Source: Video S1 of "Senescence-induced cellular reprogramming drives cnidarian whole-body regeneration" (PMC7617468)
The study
The authors cut off the hypostome, the oral tip of the head, from polyps of the cnidarian Hydractinia symbiolongicarpus, remove the tentacles, keep the isolated piece in seawater, and study how its cells and tissue behave over the following days and whether cellular senescence plays a part.

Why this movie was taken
To follow Cdki1-expressing cells in living tissue after amputation. The hypostome comes from a transgenic reporter animal with membrane GFP (GFP-CAAX) under the control elements of Cdki1, a CDKN1A (p21)-like cell cycle inhibitor gene used here as a senescence marker. No drug treatment is stated. Live samples were embedded in low-melt agarose and imaged by confocal microscopy (spinning disc or laser scanning; which one is not stated). Single panel. The first and last frames look like greyscale transmitted light; whether and how GFP is displayed in other frames is unsure. The printed clock runs from 26 to 48 hrs (hours post amputation); 23 frames, so probably about 1 h apart. Scale bar 20 µm.

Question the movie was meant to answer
What, if anything, happens to the Cdki1 reporter cells and to the isolated hypostome during this period?

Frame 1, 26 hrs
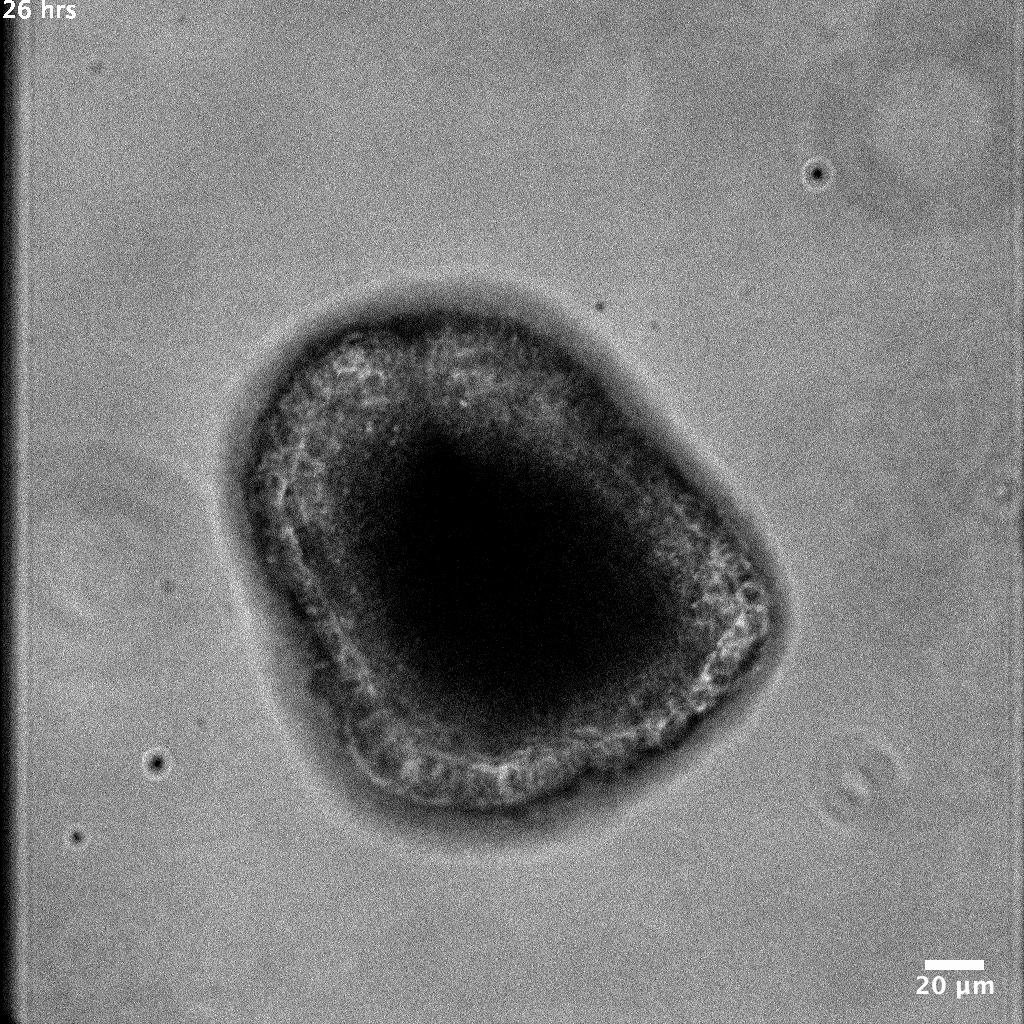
The isolated hypostome is a fragment of two epithelia, an outer epidermis and an inner gastrodermis, joined by a thin mesoglea and interspersed with nerve, gland and stinging cells. On an intact polyp it forms the mouth cone, opening to take in prey. In Hydractinia, the migratory stem cells (i-cells) normally reside lower in the body column, so this piece begins essentially without them and any rebuilding must draw on somatic cells. Cdki1, like p21, is expected to restrain the cell cycle; cells that switch it on become candidates for senescence, though the reporter alone cannot prove permanent arrest. The movie asks whether such cells persist, die or leave the tissue.

At 26 hours the fragment is a compact, rounded-triangular body, a little under 200 µm long, with a continuous margin and no gaping wound in this plane, so the cut has probably closed. Its outer layer appears intact: upright cells stand side by side along one edge, bounded inside by a bright line that may be the mesoglea. The dense core blocks transmitted light, so its darkness indicates neither a cavity nor death. No GFP signal can be distinguished here, leaving the Cdki1 cells unidentified, and no clear cell shedding is visible.

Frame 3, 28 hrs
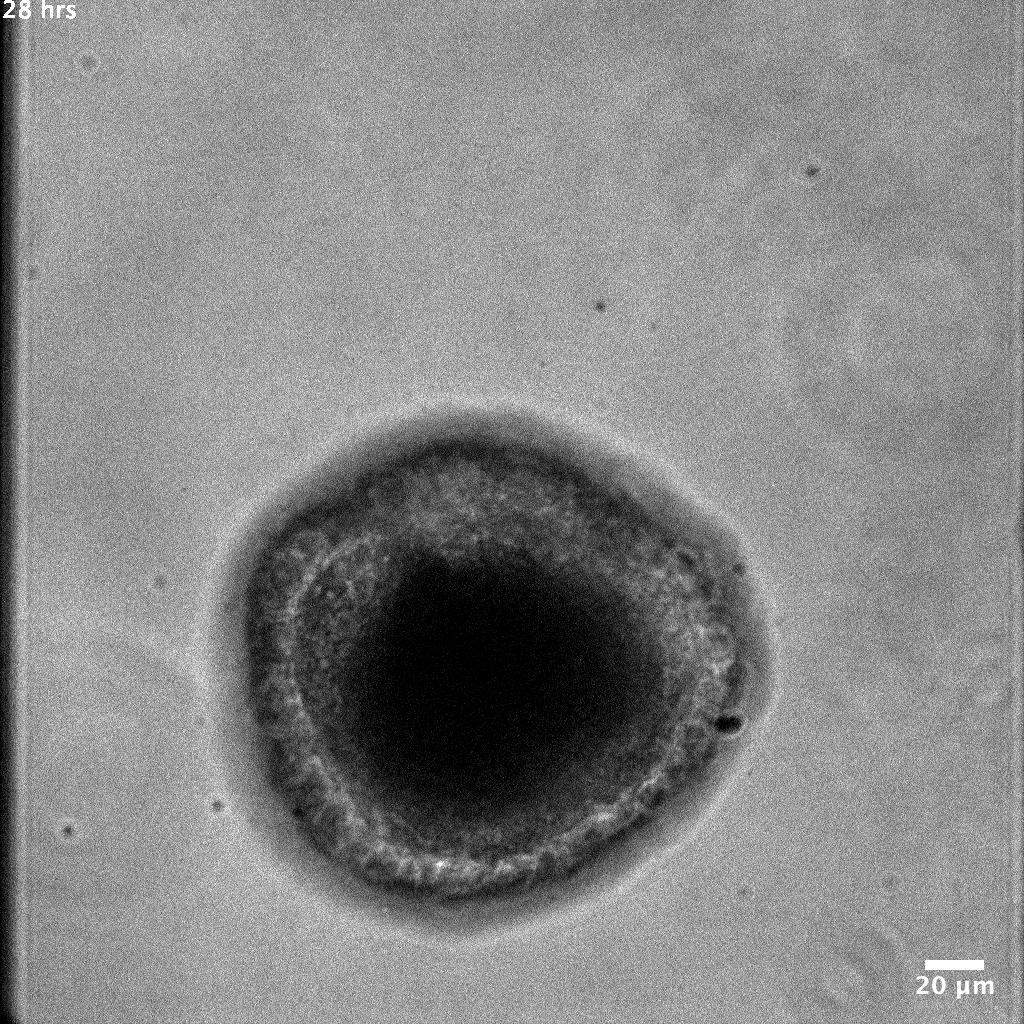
The isolated hypostome pulls itself into a rounder form. Most of the change occurs by 27 hours, when the flat flanks bow outward and the corners soften; by 28 hours the tissue is nearly circular, roughly 170 µm across, and the whole piece has slid about 27 µm within the last hour. Both hydrozoan epithelia are built of contractile epitheliomuscular cells, so their tension, working against the elastic mesoglea, probably drives the rounding. Hourly sampling cannot separate a brief muscular contraction from slower remodelling, and a tilt of the piece could contribute.

The two-layered organisation survives: the bright line, still my candidate for mesoglea, now follows much of the perimeter beneath an unbroken outer layer, so the shape change is not disintegration.

A dark oval body, about 7-8 µm long, appears beside the epidermis at 27 hours. It keeps its place within about 1-2 µm while the tissue slides past it, so it is probably stuck to the agarose or glass rather than held by the epidermis. It could be a shed cell, a stinging capsule or debris; its arrival was not captured. With no GFP distinguishable, it cannot be called a Cdki1 cell.

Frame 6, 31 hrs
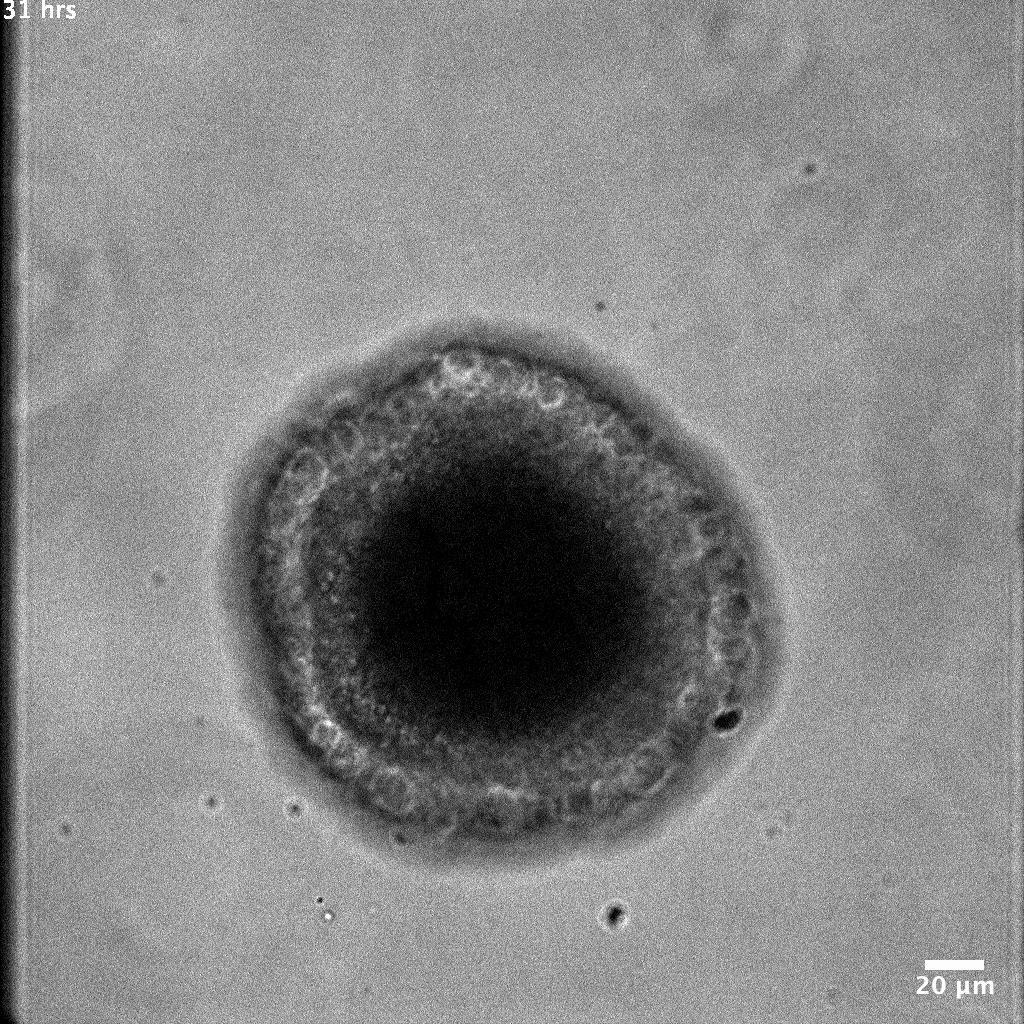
The living hypostome abruptly repositions itself while its epithelia stay joined. It changes little from 28 to 29 hours, then shifts bodily by roughly 33 µm within the next hour, back toward where it lay at 26-27 hours, and takes on a lobed outline with a notch, which has softened by 31 hours. Contraction of epitheliomuscular cells probably drives this, although slippage in the agarose could contribute. The fragment remains about 170-185 µm across, so there is no sign of major tissue loss.

Rounded cells or vacuoles, about 10-15 µm wide, now stand out around the outer layer. The epithelial cells may be rounding up, but a rolled fragment would also bring different cells into focus.

Particles first seen at the margin by 29 hours stay in place as the tissue retreats. They could be shed cells or debris; none is seen leaving. The dark oval also stays put throughout, so these fixed bodies show that the tissue itself moved. Without distinguishable GFP, none can be assigned to Cdki1 cells.

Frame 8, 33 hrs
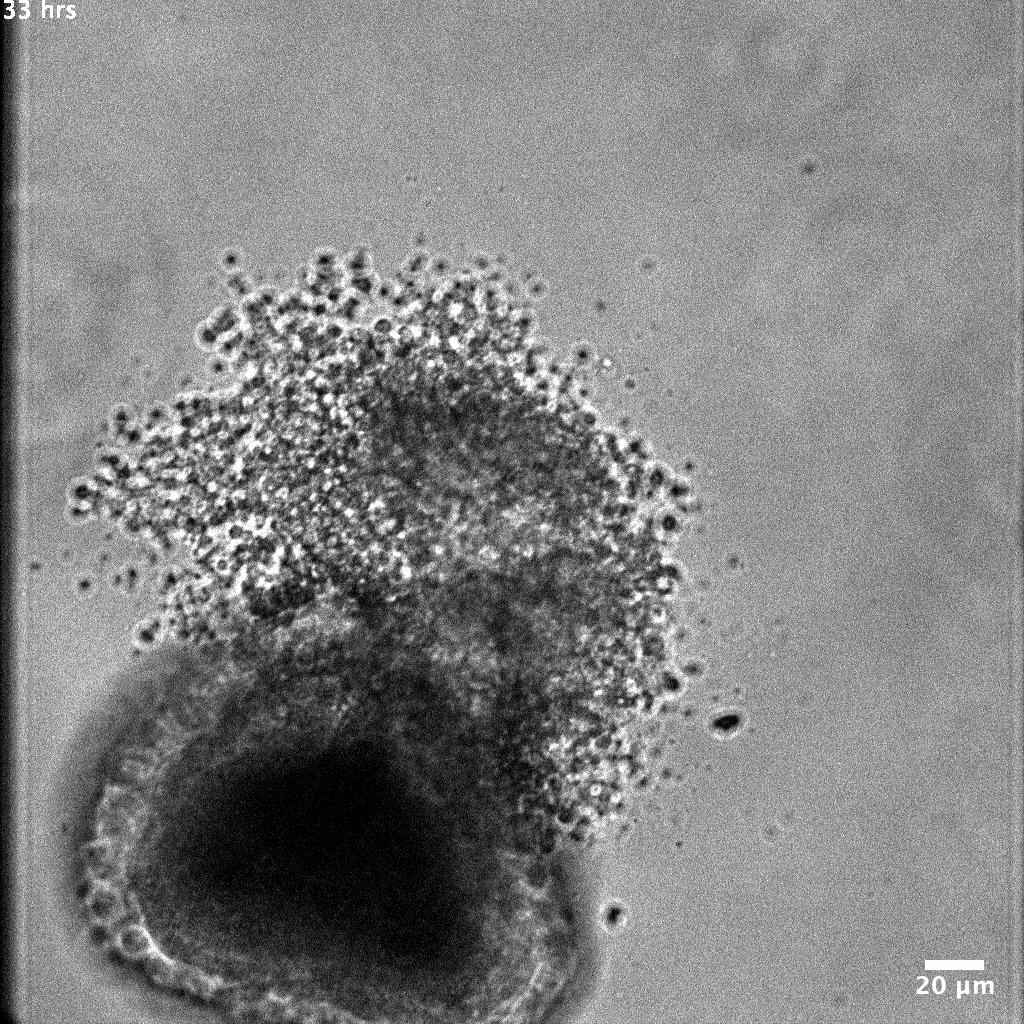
The hypostome abruptly discharges a large mass of loose material. At 32 hours its layered epithelium is still continuous and only slightly angular; by 33 hours many hundreds of rounded bodies, mostly about 3-5 µm across, spread over roughly 200 µm from one side. The tissue has moved about 95 µm, away from most of the mass. Neighbouring particles stay put, so the fragment itself moved, and much of the mass lies where it had been.

The outer layer cannot be traced on the side facing the mass, where the dense core tapers to a point toward the material; either the wall is open there or loose bodies cover it. Epitheliomuscular contraction or fluid pressure in the enclosed gastric cavity probably forced contents out through the mouth, the healed cut or a tear. In regenerating spheroids of the freshwater relative Hydra, fluid swelling and actomyosin contraction tear both epithelial layers and can expel debris (PMC11925399), so local rupture with cell dissociation is a serious possibility here. The far side keeps its bright line and rounded outer cells, and the core stays dense, which argues against wholesale disintegration.

The bodies could be whole small cells, fragments or released granules. Expelling senescent cells would fit the study's question, but with no GFP distinguishable, that remains a guess.

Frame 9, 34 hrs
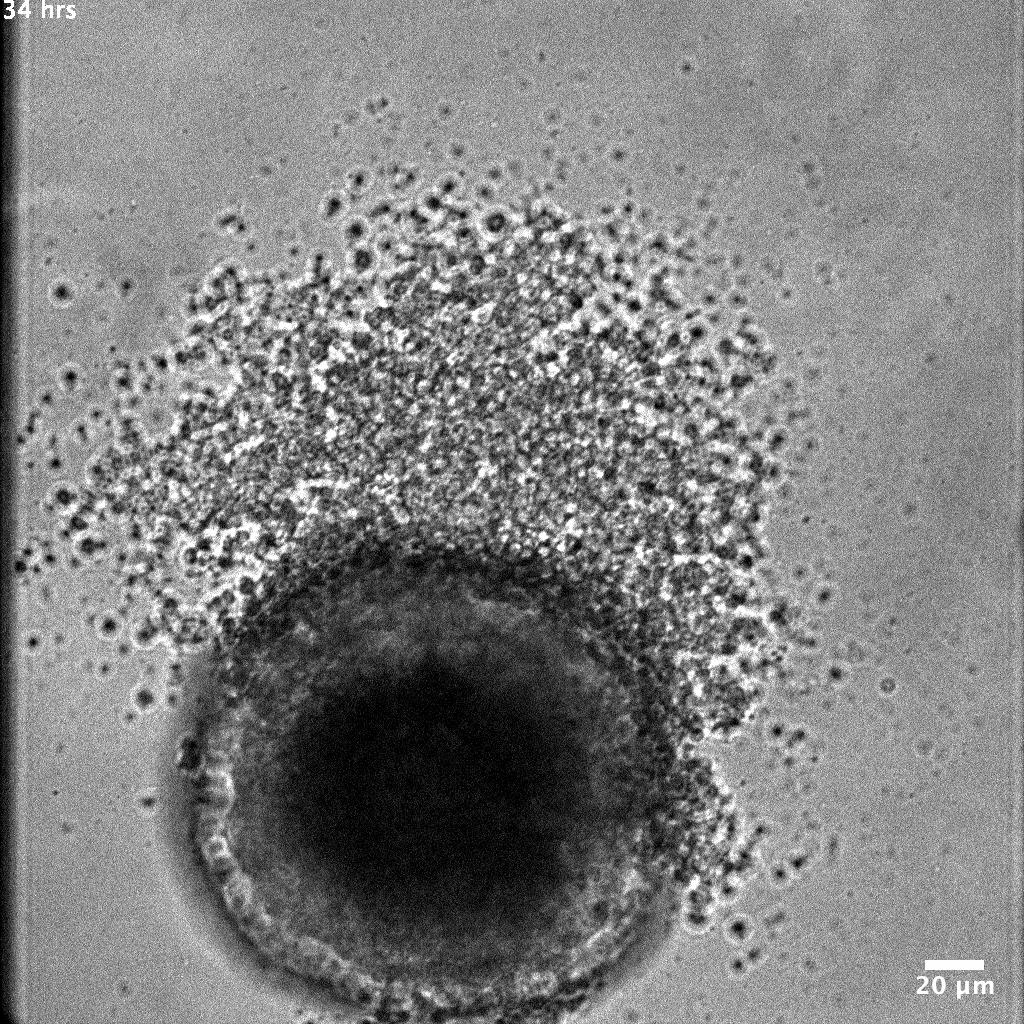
The hypostome rounds up again after the discharge, so the remaining tissue still holds together. The flattened, angular fragment becomes nearly circular, about 170-180 µm across, close to its width before the discharge. It shifts roughly 30-40 µm, mostly sideways along the mass and only about 15 µm back toward where it had been. Renewed epitheliomuscular tension could produce this, although rolling could also turn an intact face into view. The side facing the mass, where no wall could be followed an hour earlier, now shows a smooth, continuous rim with no visible gap. That favours a brief opening over lasting rupture; in Hydra spheroids, rupture holes typically reseal within about 10 minutes, and very large ones within about an hour (PMC11925399). Overlapping particles could still hide a small hole. The opposite side keeps its rounded outer cells, and the core remains dense. Similar width in one plane does not rule out tissue loss.

The released bodies loosen and spread some 20-30 µm farther. Many are now separate while others stay packed or clumped, so adhesion among them is uneven. Drift, displacement by the returning tissue or further release could explain the spread. With no distinguishable GFP, their Cdki1 status remains unknown.

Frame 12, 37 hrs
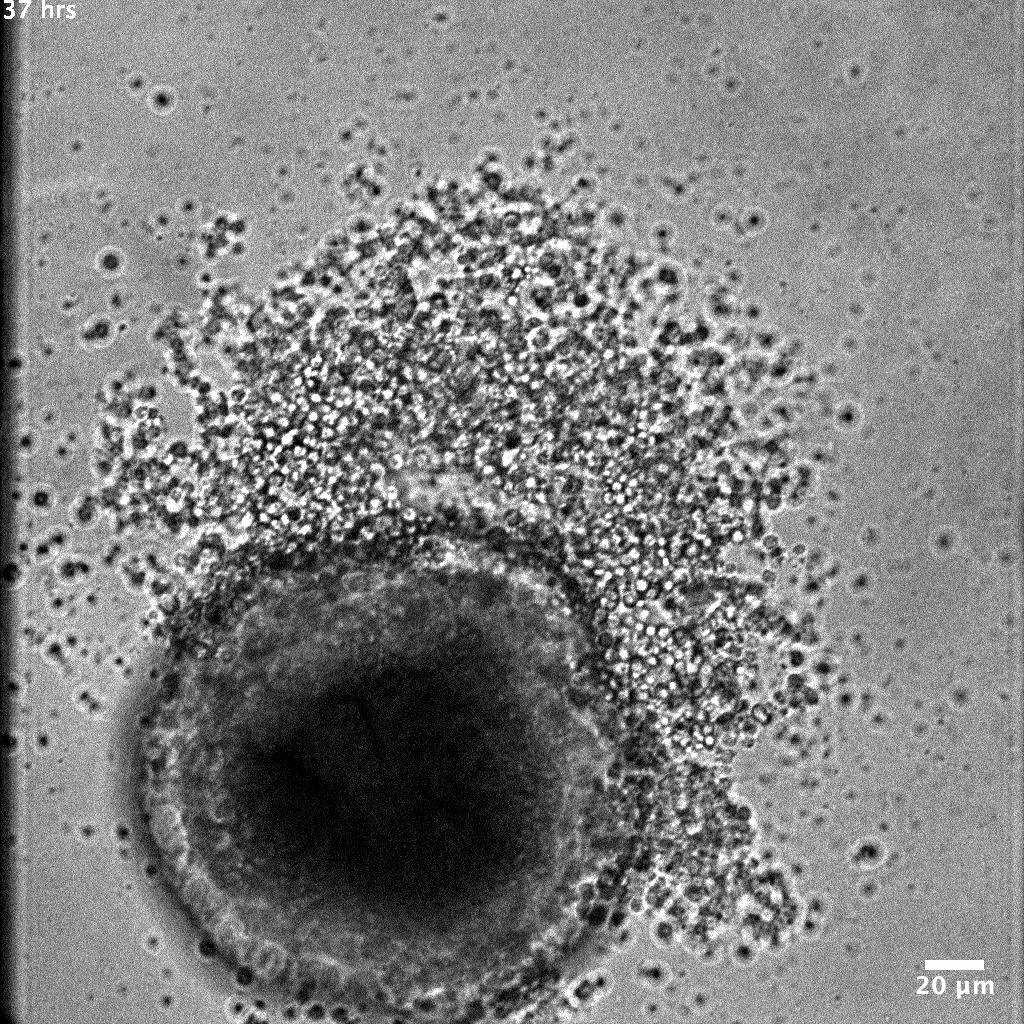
The hypostome remains a coherent, contractile tissue after the discharge, and no second burst follows. It pushes about 12-16 µm into the released mass by 35 hours, draws back about 10 µm by 36, then shifts about 14 µm sideways by 37, while staying about 170-180 µm across. Intermittent epitheliomuscular contraction probably drives these movements, although passive slippage is possible. A continuous rim is still visible facing the mass, and a narrow clear strip appears outside it at 37 hours, consistent with a closed body wall drawing away from loose material. Faint lines in the dense core could be folds of the gastrodermis or its cavity.

The released bodies persist as a pile and become more distinct, many round and a few micrometres wide. Their typical width does not grow, so swelling is not supported; rounding up as they lose tissue contact, slow spreading of the pile or settling into focus would make single bodies easier to see. Several clumps hold together from hour to hour. Without distinguishable GFP, neither their viability nor their Cdki1 status can be read.

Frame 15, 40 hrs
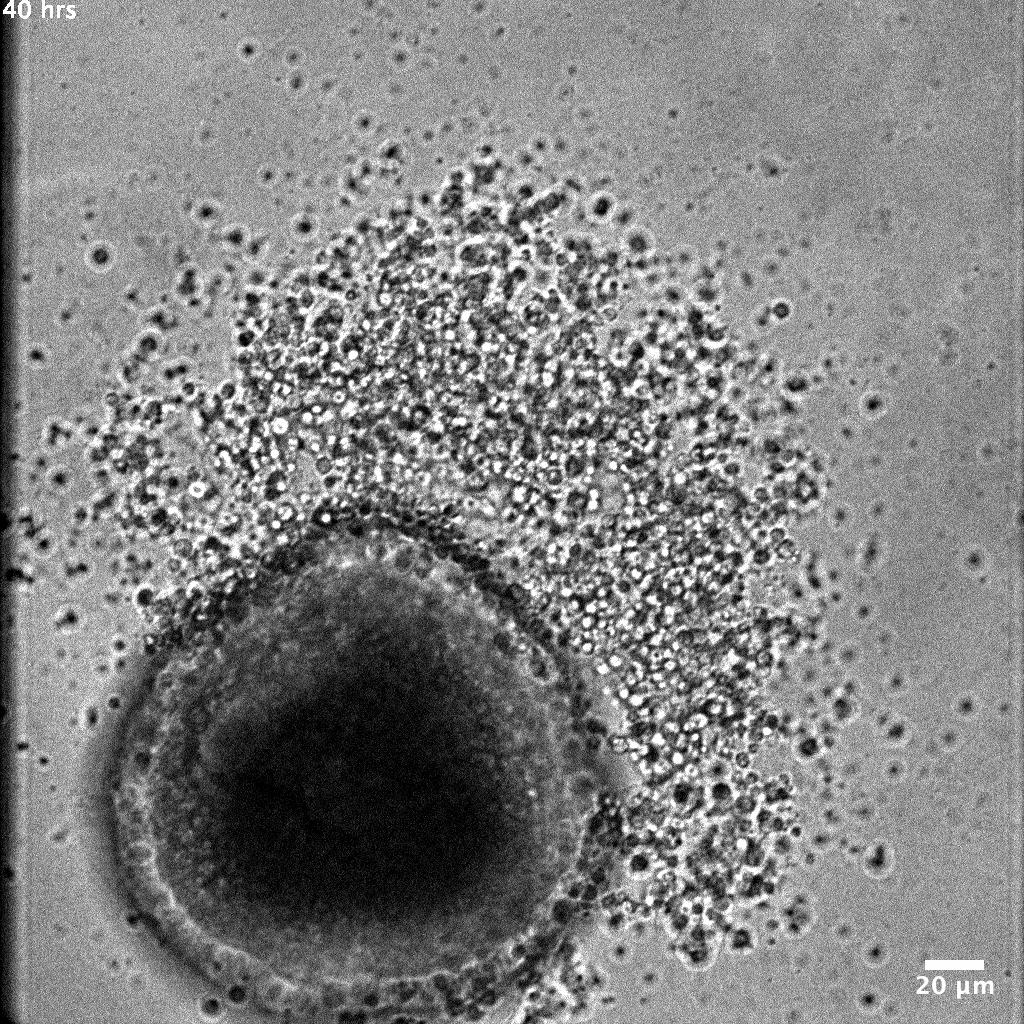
The hypostome keeps moving as a closed, coherent tissue, and there is still no second discharge. It shifts back and forth hour by hour, staying about 170 µm across, then by 39-40 hours draws out into a blunt dome pushed about 10 µm farther into the released mass. Uneven epitheliomuscular tension could shape this, though rolling remains possible. Rounded cells are now visible beneath the rim facing the mass, and the bright line is continuous along much of the far side, supporting a resealed or never broadly torn wall.

The faint lines in the dense core branch at 38 hours, and by 40 hours one borders a rounded lobe. This favours folds of the gastrodermis around a narrow gastric cavity; gastrodermal ridges also surround the mouth cavity in intact hydrozoan polyps.

The released mass becomes looser, and small outlying clumps that had persisted break up by 40 hours. Weakening adhesion or cell breakdown could cause this, as could drift or disturbance by the moving tissue. No GFP is distinguishable, so Cdki1 identity remains unresolved.

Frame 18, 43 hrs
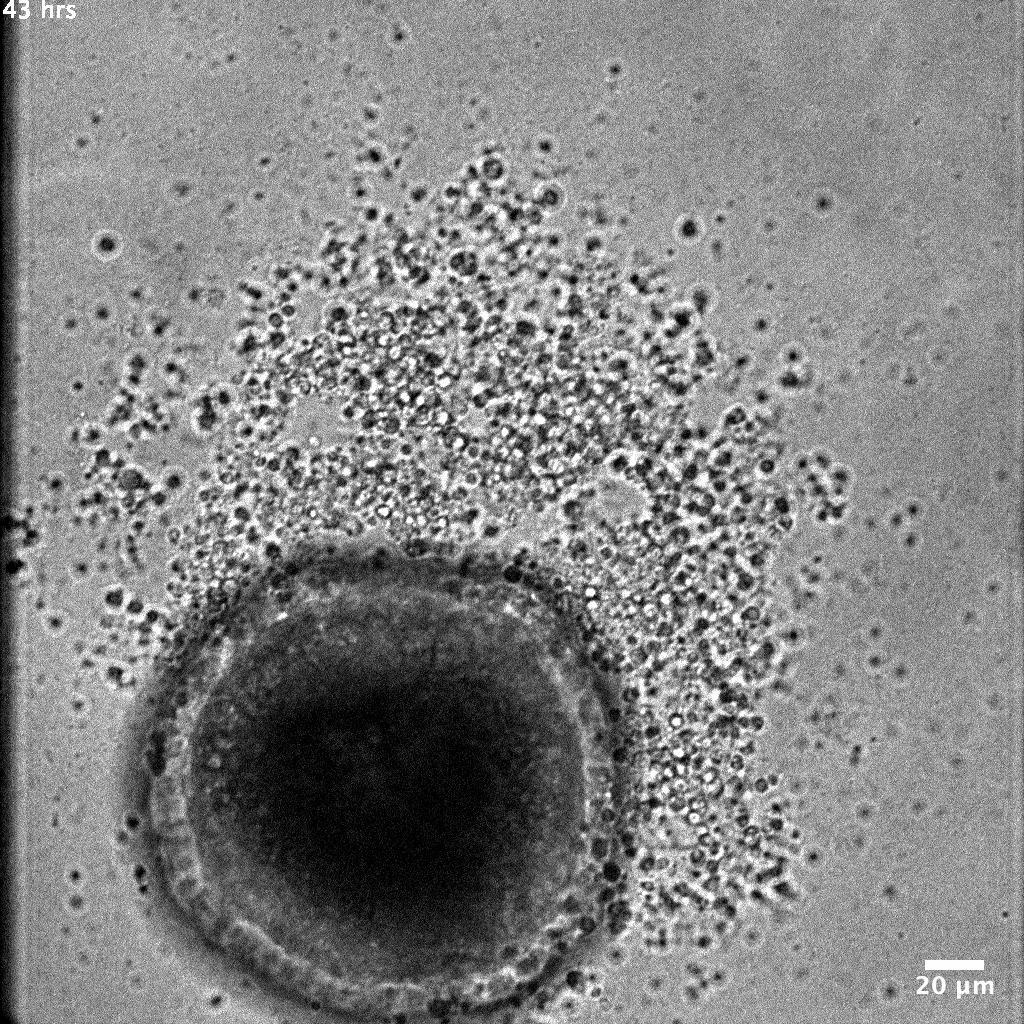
The hypostome relaxes from its dome into a rounder body and keeps its epithelia closed. By 41 hours the rim facing the released mass has drawn back about 10-15 µm and stays there, consistent with epitheliomuscular tension evening out, or with rolling. Its width remains about 165-175 µm, and there is no new burst.

The probable mesoglea now traces a nearly complete ring. Outside it, epidermal cells form a row with visible partitions on the side away from the mass, so an organised sheet persists there, though a better plane of section may contribute. The lobe within the core is no longer visible, so my reading of it as a lasting gastrodermal fold is weaker.

The released mass thins, with clear spaces widening to about 15-20 µm, while its outer reach barely changes. Cells or fragments may be breaking down or clumping, but settling out of focus could look similar. Without distinguishable GFP, the fate of Cdki1 cells remains unknown.

